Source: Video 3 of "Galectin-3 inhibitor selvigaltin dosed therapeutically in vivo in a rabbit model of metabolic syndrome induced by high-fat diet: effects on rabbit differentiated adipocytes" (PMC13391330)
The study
Male New Zealand White rabbits received a regular diet or a high-fat diet for 12 weeks, with vehicle or oral selvigaltin (0.3, 1.0 or 5.0 mg/kg) from week 9. Preadipocytes isolated from their visceral fat were differentiated into adipocytes in culture, and their mitochondria, superoxide, lipid droplets and gene expression were examined.

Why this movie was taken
It is one of the live time-lapses used to measure mitochondrial motility. Green is MitoTracker Green, which labels mitochondria. Single panel, widefield fluorescence; the methods give a 63x oil objective for MitoTracker images. The recording lasts 180 s; the methods give both 15 s and 5 s intervals, and the 13 frames fit 15 s. No scale bar or clock is visible. The diet and dose group is not labelled; by file order it may be high-fat diet plus 0.3 mg/kg or 5.0 mg/kg selvigaltin, but this is unsure.

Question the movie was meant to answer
How do individual mitochondria look and move in adipocytes from this animal group over three minutes?

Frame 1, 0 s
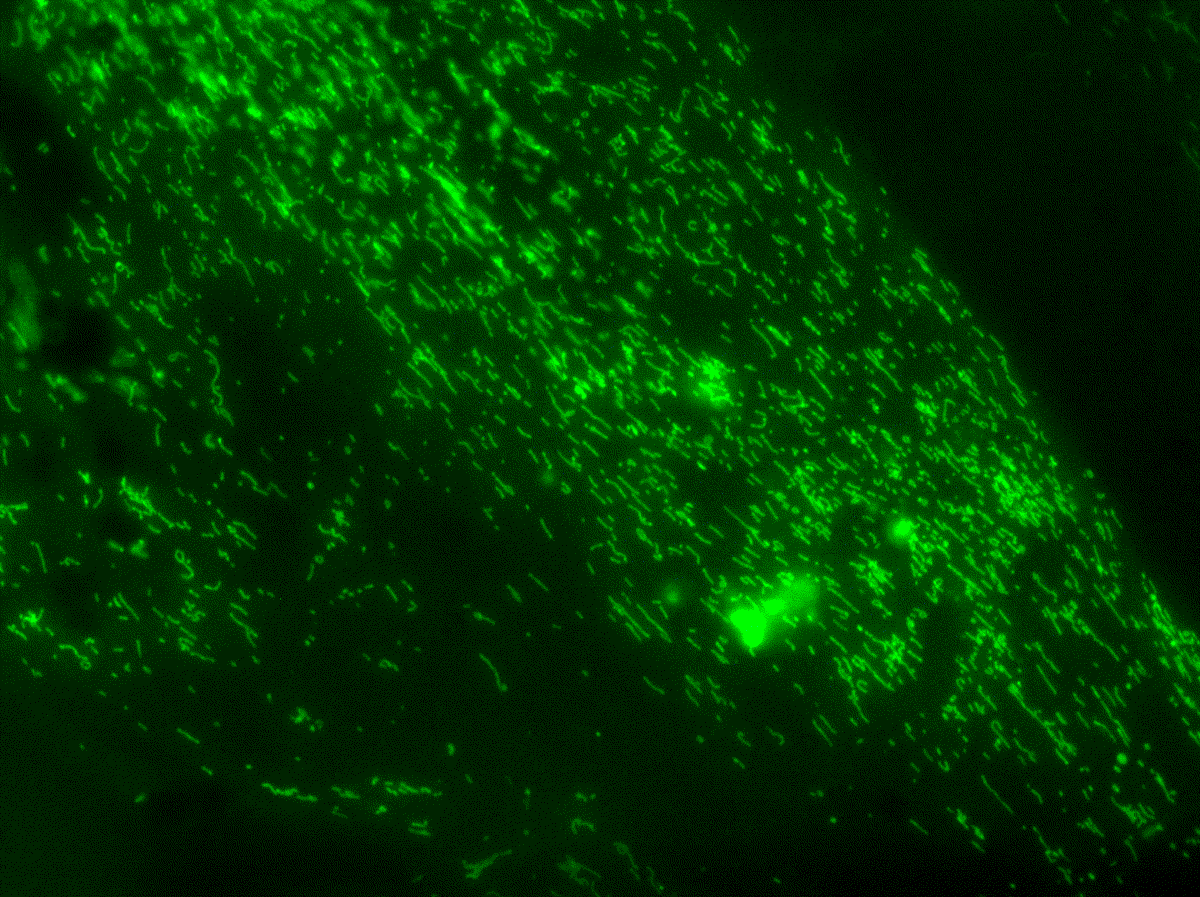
These are rabbit adipocytes, differentiated in culture from visceral preadipocytes, with their mitochondria labelled by MitoTracker Green. The dye reports mainly where mitochondria are and what shape they have, and says little about how well they respire. In other cells, kinesin and dynein haul mitochondria along microtubules, while fusion (mitofusins, OPA1) and fission (DRP1) set their length; contacts with ER, actin or lipid droplets can hold them in place. The experiment asks how much of this movement and remodelling occurs in three minutes, in a culture whose diet and dose group is uncertain.

At the start, the mitochondrial population is largely divided into separate short rods and dots, with some longer threads and a few curls or rings, rather than one connected network. Through the broad, well-populated cell region, many rods lie parallel to its long edge, probably following aligned microtubules. Mitochondria crowd toward one end, where blur suggests thicker cytoplasm, and thin out in the neighbouring area. Small dark round gaps among the sparser mitochondria could be lipid droplets, but no lipid marker confirms this. The few intense, blurred bodies may be clumped mitochondria or dye-retaining debris. One frame cannot separate recent fission from a stably short population, nor show motility.

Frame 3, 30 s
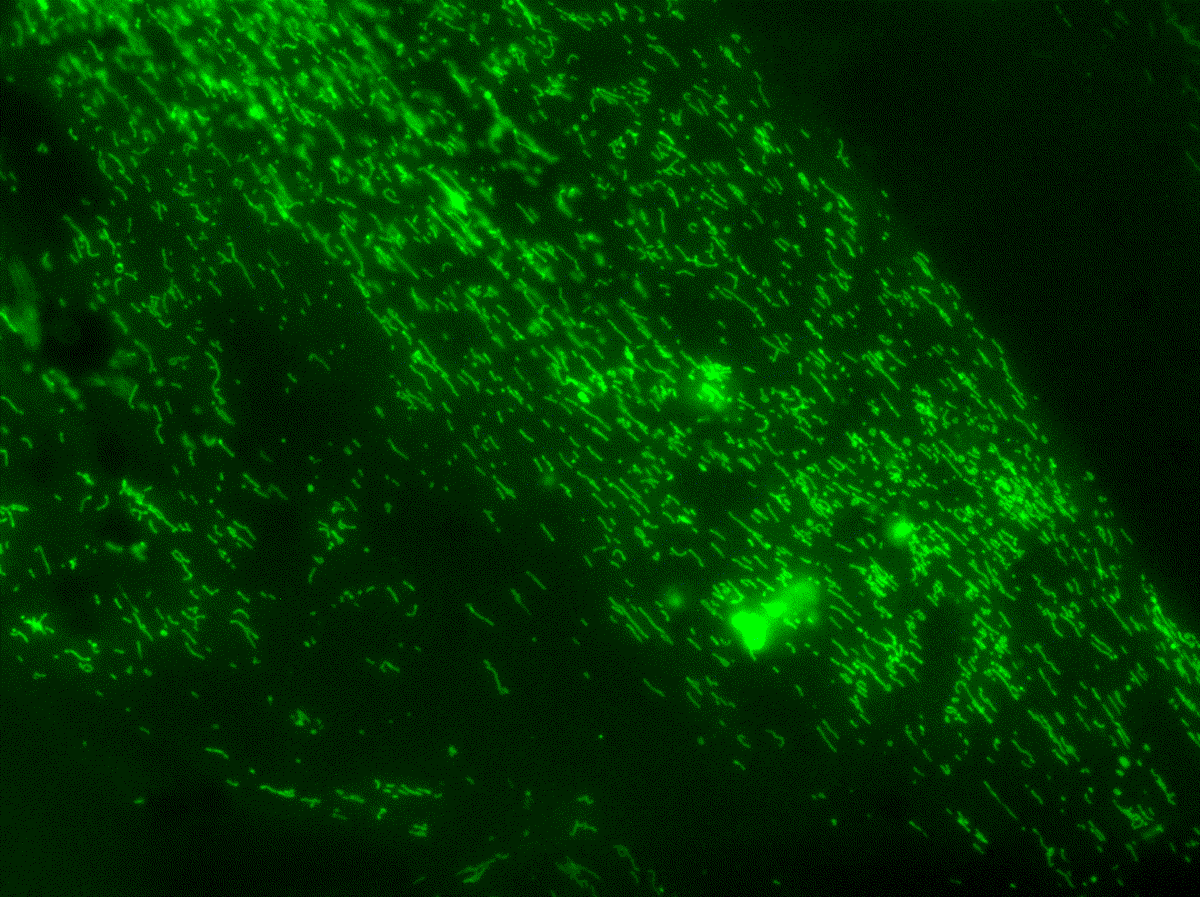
Most mitochondria jostle and re-orient in place, while a few in the sparse area already make clear moves. Many rods shift slightly, bend or change alignment with their neighbours, but the dense band, the sparse area and its longer threads stay recognisable, so the cell itself has not crept or contracted appreciably. The jostling is probably thermal and cytoskeletal agitation plus brief motor pulls opposed by tethering.

Two isolated rods head toward the row of end-to-end mitochondria. If the short one is the same rod in both frames, it jumps about two of its own lengths in the first 15 s, then hardly moves to 30 s. The longer one barely moves at first, then advances most of its length by 30 s. Such run-and-pause travel fits motors on microtubules. Between them and the band, a compact spindle puts out a thin tail by 30 s; a motor could be pulling it, as in kinesin-driven tubulation in other cells (PMC7478960), or a tilted rod may be settling into focus.

Small rings persist, including an open one among the band's rods and a lasso-like ring with a hooked tail beside a dark gap, so these curls last at least tens of seconds. At 15 s spacing, crowded rods cannot be matched reliably, so apparent joining or splitting there is not evidence of fusion or fission. The intense bodies barely move, fitting debris or immobile clumps.

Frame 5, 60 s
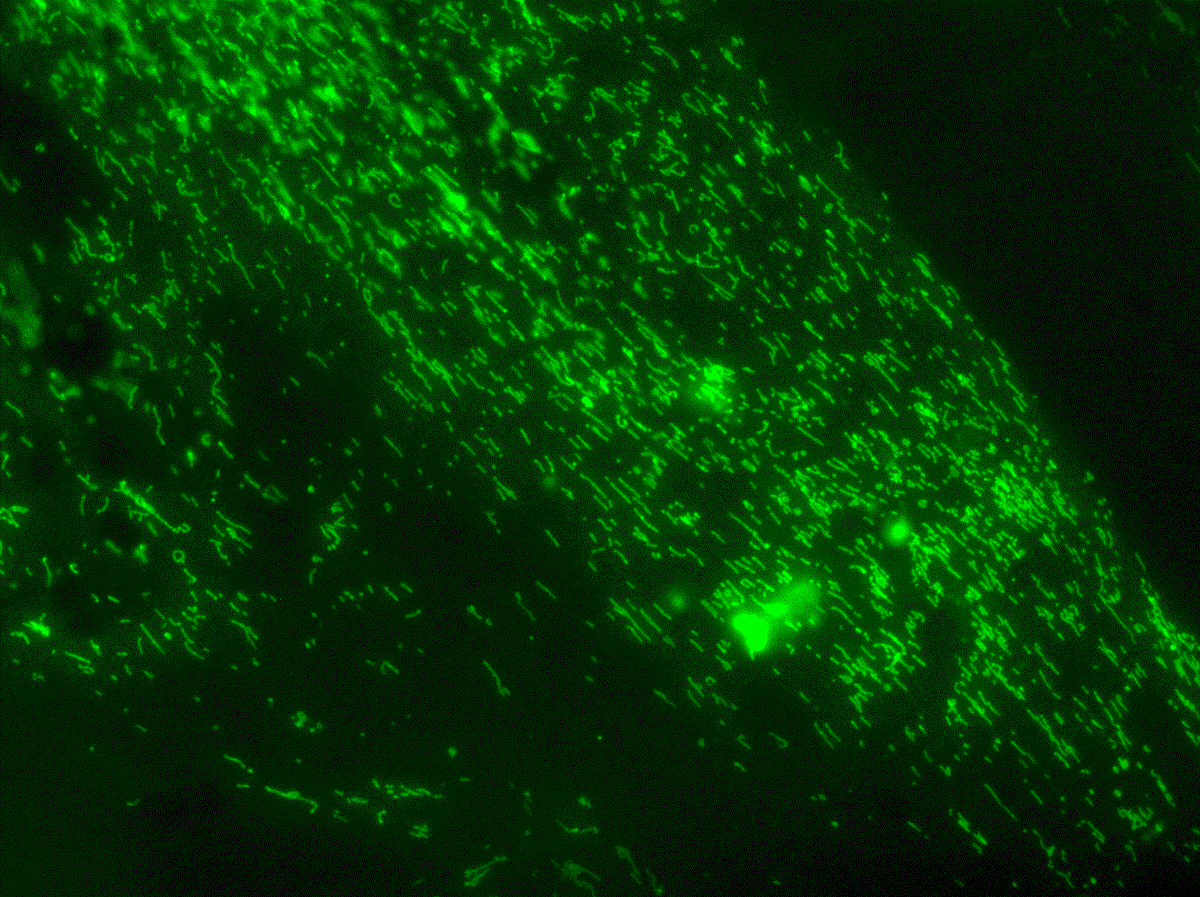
A minority of mitochondria now make moves along their own long axis, while most still jostle in place. The longer rod approaching the end-to-end row slides further over both 15 s steps, until its front meets a small stationary mitochondrion at 60 s and the two look like one. The short rod beside it moves once more by 45 s, then parks just short of the row. An isolated rod beside the dense band slides about a third of its length between 45 and 60 s. The whole field creeps by less than a rod's width, so stage drift does not explain this. Motors on microtubules remain likely, though sliding of the cytoskeleton could also carry rods.

Contacts change too. In the row, a narrow gap between two neighbours at 30 s is bridged by 45 s and stays bridged, giving one thread with a hooked end. The reverse happens to the lasso beside the dark gap, where by 60 s the ring stands apart from its tail. These could be fusion and fission, but touching or overlapping mitochondria would look the same. The compact spindle has stretched into a bright head with a long thin tail, consistent with pulling.

In the thick cytoplasm, the branched bundle keeps its outline until 45 s, then is a shorter, looped clump at 60 s. Release of tension or loss of a tether could do this, but so could tilting out of focus.

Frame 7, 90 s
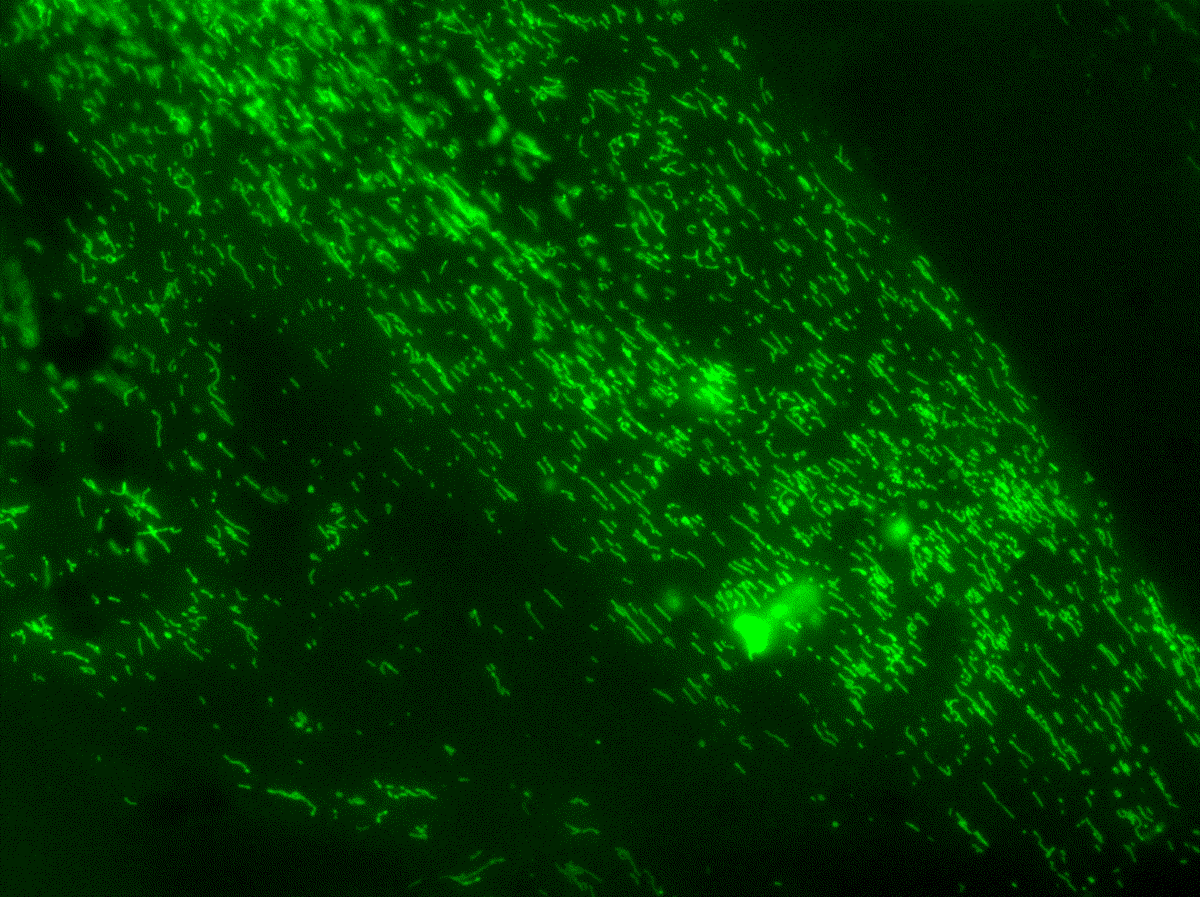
Rearrangement now stands out more than travel. In the sparse area, a long thread recasts itself by 75 s and is a spray of short, differently angled pieces beside a dark round gap by 90 s. The neighbouring ring elongates and drops open at 75 s; at 90 s it is gone and a new arm of the spray points to where it lay, so it probably uncurled and swung across. That makes bending and regrouping of overlapping rods likelier than fission as the source of the spray, perhaps helped by a lipid droplet or cytoskeletal tension.

Division is a better candidate elsewhere. Near the band, a mitochondrion whose neck was thin at 60 s is parted by a clear gap at 75 s, and its short end piece has moved farther off by 90 s. MitoTracker cannot exclude two rods that had only been touching.

In the thick cytoplasm, a compact bright cluster spreads into parallel rods along the band axis, consistent with microtubule alignment. The looped clump noted at 60 s opens again, which favours reversible bending or tilt over lasting collapse.

Transport stays a minority behaviour. One isolated rod beside the band slides lengthwise over both steps, about a third of its length in all, and by 90 s a faint rod that had sat near the end-to-end row has set off. The row itself and the two rods near it hold still.

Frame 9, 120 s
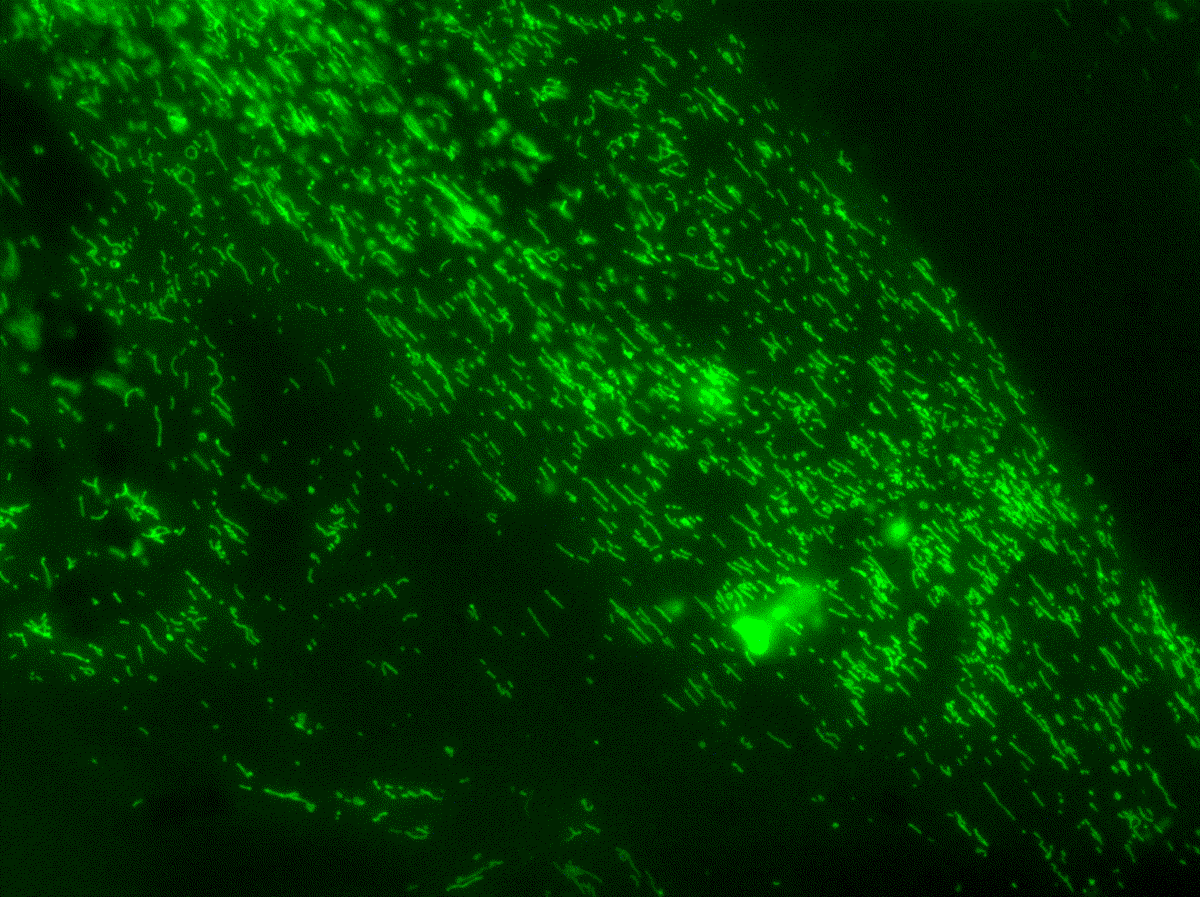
Several mitochondria come apart in this interval, while bending and regrouping continue. The long rod parked near the end-to-end row thins near its rear and by 120 s has left its tail end behind as a small dot across a clear gap. In other cells, a thin tail can be pulled from a mitochondrion and detached with DRP1's help (PMC10998583); here tension on a tethered tail is only a guess. A long thread near the band, whole at 90 s, is a line of separate segments by 105 s and still so at 120 s. Fission could explain both, but so could end-to-end rods drawing apart or parts leaving focus.

Around the dark round gap, the splayed pieces keep their spoke-like arrangement to 105 s, then draw into a compact tangle by 120 s, with the outer arm left as a separate piece. Flexible, overlapping rods being pulled together would do this. By the other, larger gap, a blurred mitochondrial mass loses its far part and becomes one compact clump, by retraction or a change of depth.

Transport is clearest in the faint rod beyond the row: it moves about one body length per 15 s along a smooth path toward a pair of mitochondria and nearly reaches them by 120 s. Its steady direction fits a motor on a microtubule. The thick-cytoplasm bundle largely persists.

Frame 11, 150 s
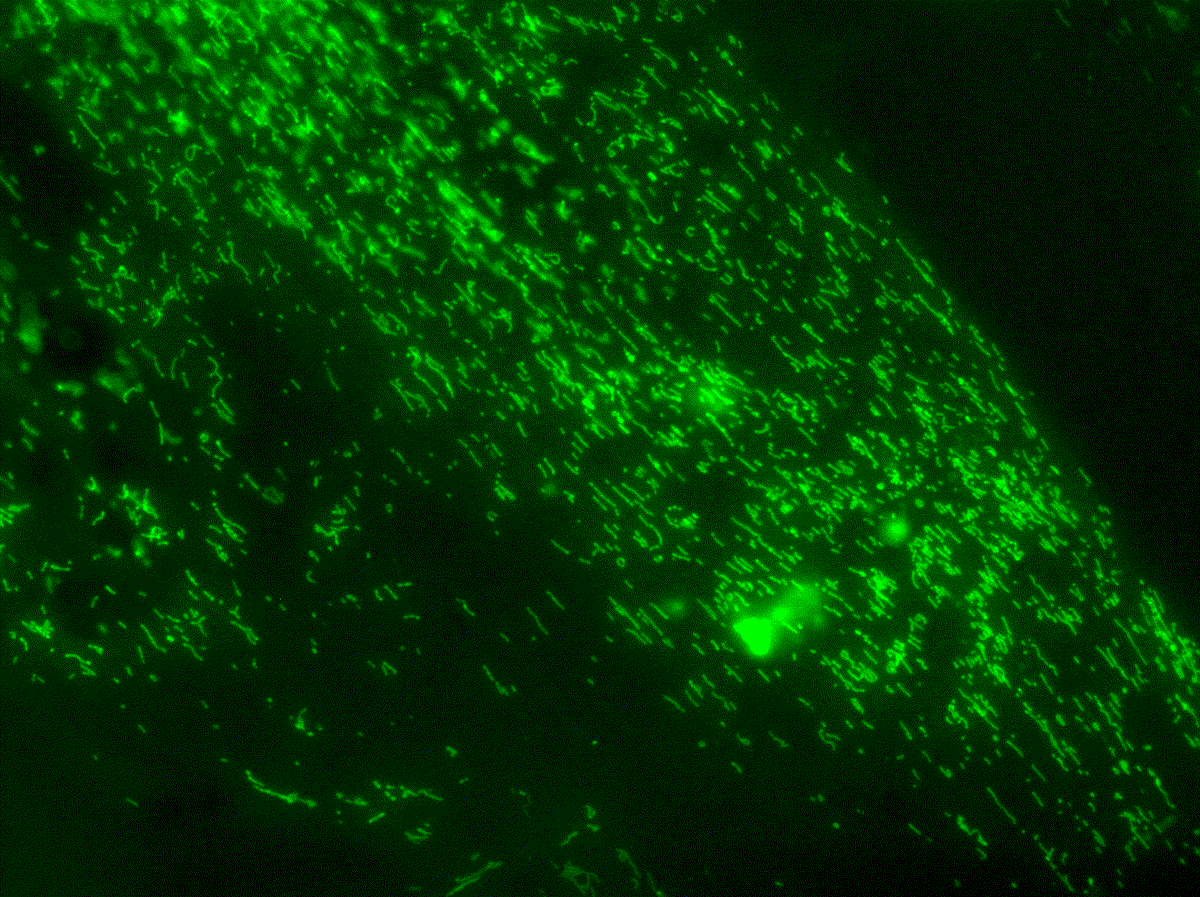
Directed travel brings mitochondria to their neighbours at two places. Near the end-to-end row, by 135 s the parked short rod is no longer separate and the row's near end reaches to where it lay, while the longer rod closes in; at 150 s they look like one longer thread. Close up, two strands still lie side by side at the junction, so overlap explains the contact at least as well as fusion. Beyond the row, the faint rod reaches its pair of mitochondria by 135 s and can no longer be told apart from them. In other cells, fusion can be followed by division within tens of seconds (PMC3359327), but MitoTracker cannot show whether contents mixed.

The thread that was broken into segments partly closes up again by 150 s, favouring end-to-end rods that part and meet, or fission followed by fusion, over lasting fragmentation. The short piece that parted from its neighbour near the band jumps most of its length away between 135 and 150 s.

In the thick cytoplasm, the compact bundle draws out by 135 s into roughly parallel rods along the band axis, probably through sliding along aligned microtubules. A bright round body within the band also begins to shed distinct rods, so it is at least partly a cluster of mitochondria rather than debris. A long hooked rod is distinct at the band's sparse edge.

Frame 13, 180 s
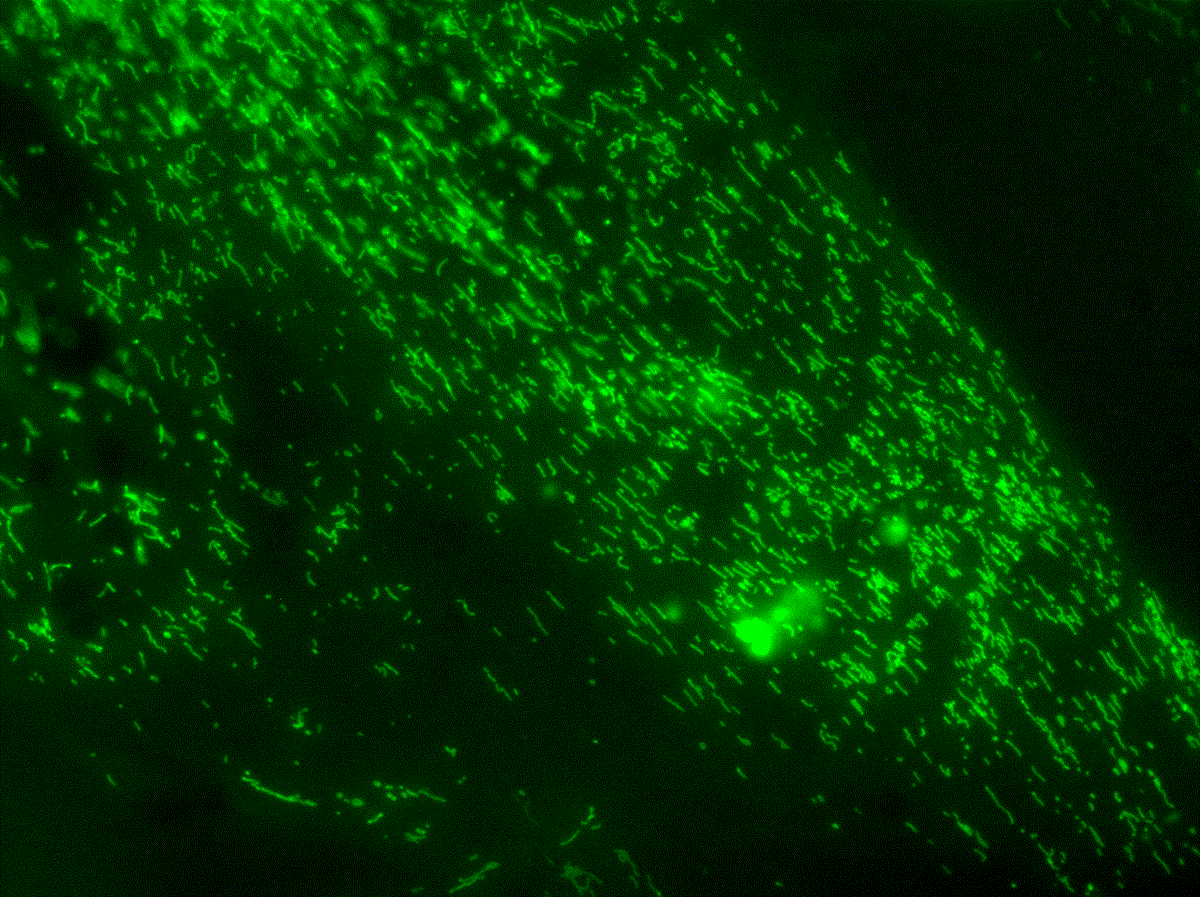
In the last 30 s, transport shows as short runs, pauses and reversals, against a background of local jostling. The short piece near the band that had jumped away by 150 s jumps most of the way back by 165 s, then hardly moves. A longer rod at the dense band's edge slides the opposite way, more in the first step than the second. Opposed directions argue against stage drift or one shared flow. Reversal fits kinesin and dynein acting on the same mitochondrion, though elastic recoil is possible and no motor was labelled. Beyond the end-to-end row, a faint dot now follows nearly the route taken earlier by the faint rod; two travellers in succession suggest a shared track, probably a microtubule.

The long thread by the row still holds its contacts, but its end is resolved at 180 s as separate strands, which favours overlapping mitochondria over complete fusion. The previously segmented thread looks continuous again apart from a small end piece.

In the band, the bright round body loosens into long rods that reach outward from a dimmer blurred core, while the most intense body nearby stays unchanged, so a general focus shift is an unlikely cause. The thick-cytoplasm bundle loosens similarly.

Over three minutes, most mitochondria stayed short and local while a few travelled. Without a labelled group or a control, this cannot be credited to diet or selvigaltin.

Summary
Adipocytes position mitochondria by motor transport along microtubules and by tethering, and adjust their length by fusion and fission; none of this machinery was labelled here. MitoTracker Green showed a largely fragmented population of short rods and dots, many parallel to the cell's long edge. This layout persisted from 0 to 180 s, so rearrangement was local.

Most mitochondria jostled, bent or regrouped. In the sparse area, a ring present from the start parted from its tail by 60 s and probably uncurled by 90 s. A long thread became splayed pieces beside a dark gap by 90 s, then a tighter tangle by 120 s. A bright body in the band loosened into long rods from 135 s.

A minority travelled, in runs, pauses and some reversals. Two rods advanced toward an end-to-end row from the first 30 s and made contact with it by 150 s, yet separate strands were still visible there at 180 s. A faint rod ran to a pair of mitochondria between 90 and 135 s, and a dot later followed nearly the same route. Several mitochondria parted, including a rod that left its tail end behind by 120 s and a thread that broke into segments at 105 s and largely closed again by 180 s. These are candidates for fission and fusion; none is proven.

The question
The movie answers it partly. Individual mitochondria are mostly short, separate rods and dots, with fewer threads, curls and rings (0 s onward). Among those that could be followed from one frame to the next, about half, the typical 15 s shift was less than a tenth of a rod's length, and only about 4–7% moved more than a third of it. Fast or reshaped rods escape such matching, so this undercounts travel. The clearest travellers are the rods approaching the row (0–60 s) and the faint rod beyond it (90–135 s). The splayed thread (60 to 90 s) best shows reshaping.

Absolute speeds cannot be given without a scale, crowded rods lose identity over 15 s, and blur hides the thick region. Two other movies of the study, also unlabelled, show more long threads, so short rods are not simply what this dye and microscope always give. With no group labels, diet or selvigaltin effects remain untested.

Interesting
1. Mitochondria may be reshaped around lipid droplets. The pieces spread beside a dark gap at 90 s could be droplet-associated mitochondria pushed or tethered there. Confidence is low, since the gap's identity is unknown. Imaging a lipid dye alongside MitoTracker every 1–2 s would test it; perilipin-5 depletion would probe tethering.

2. Contacts between mitochondria may be temporary docking along shared tracks. Rods arrive at stationary neighbours, a segmented thread closes again, and two travellers use one route. I am fairly confident of the arrivals, but not of fusion. Matrix photoactivatable GFP would show content mixing; labelled microtubules, with nocodazole, would test the shared track.

3. The main cell may be incompletely differentiated. Its long edge, parallel mitochondria and few droplet-like gaps resemble a fibroblast-like preadipocyte. This is a guess, since the whole cell is not visible. If right, motility scores could reflect differentiation state as well as diet or dose. Staining the same cells for perilipin-1 and neutral lipid, then comparing motility by lipid content, would test it.

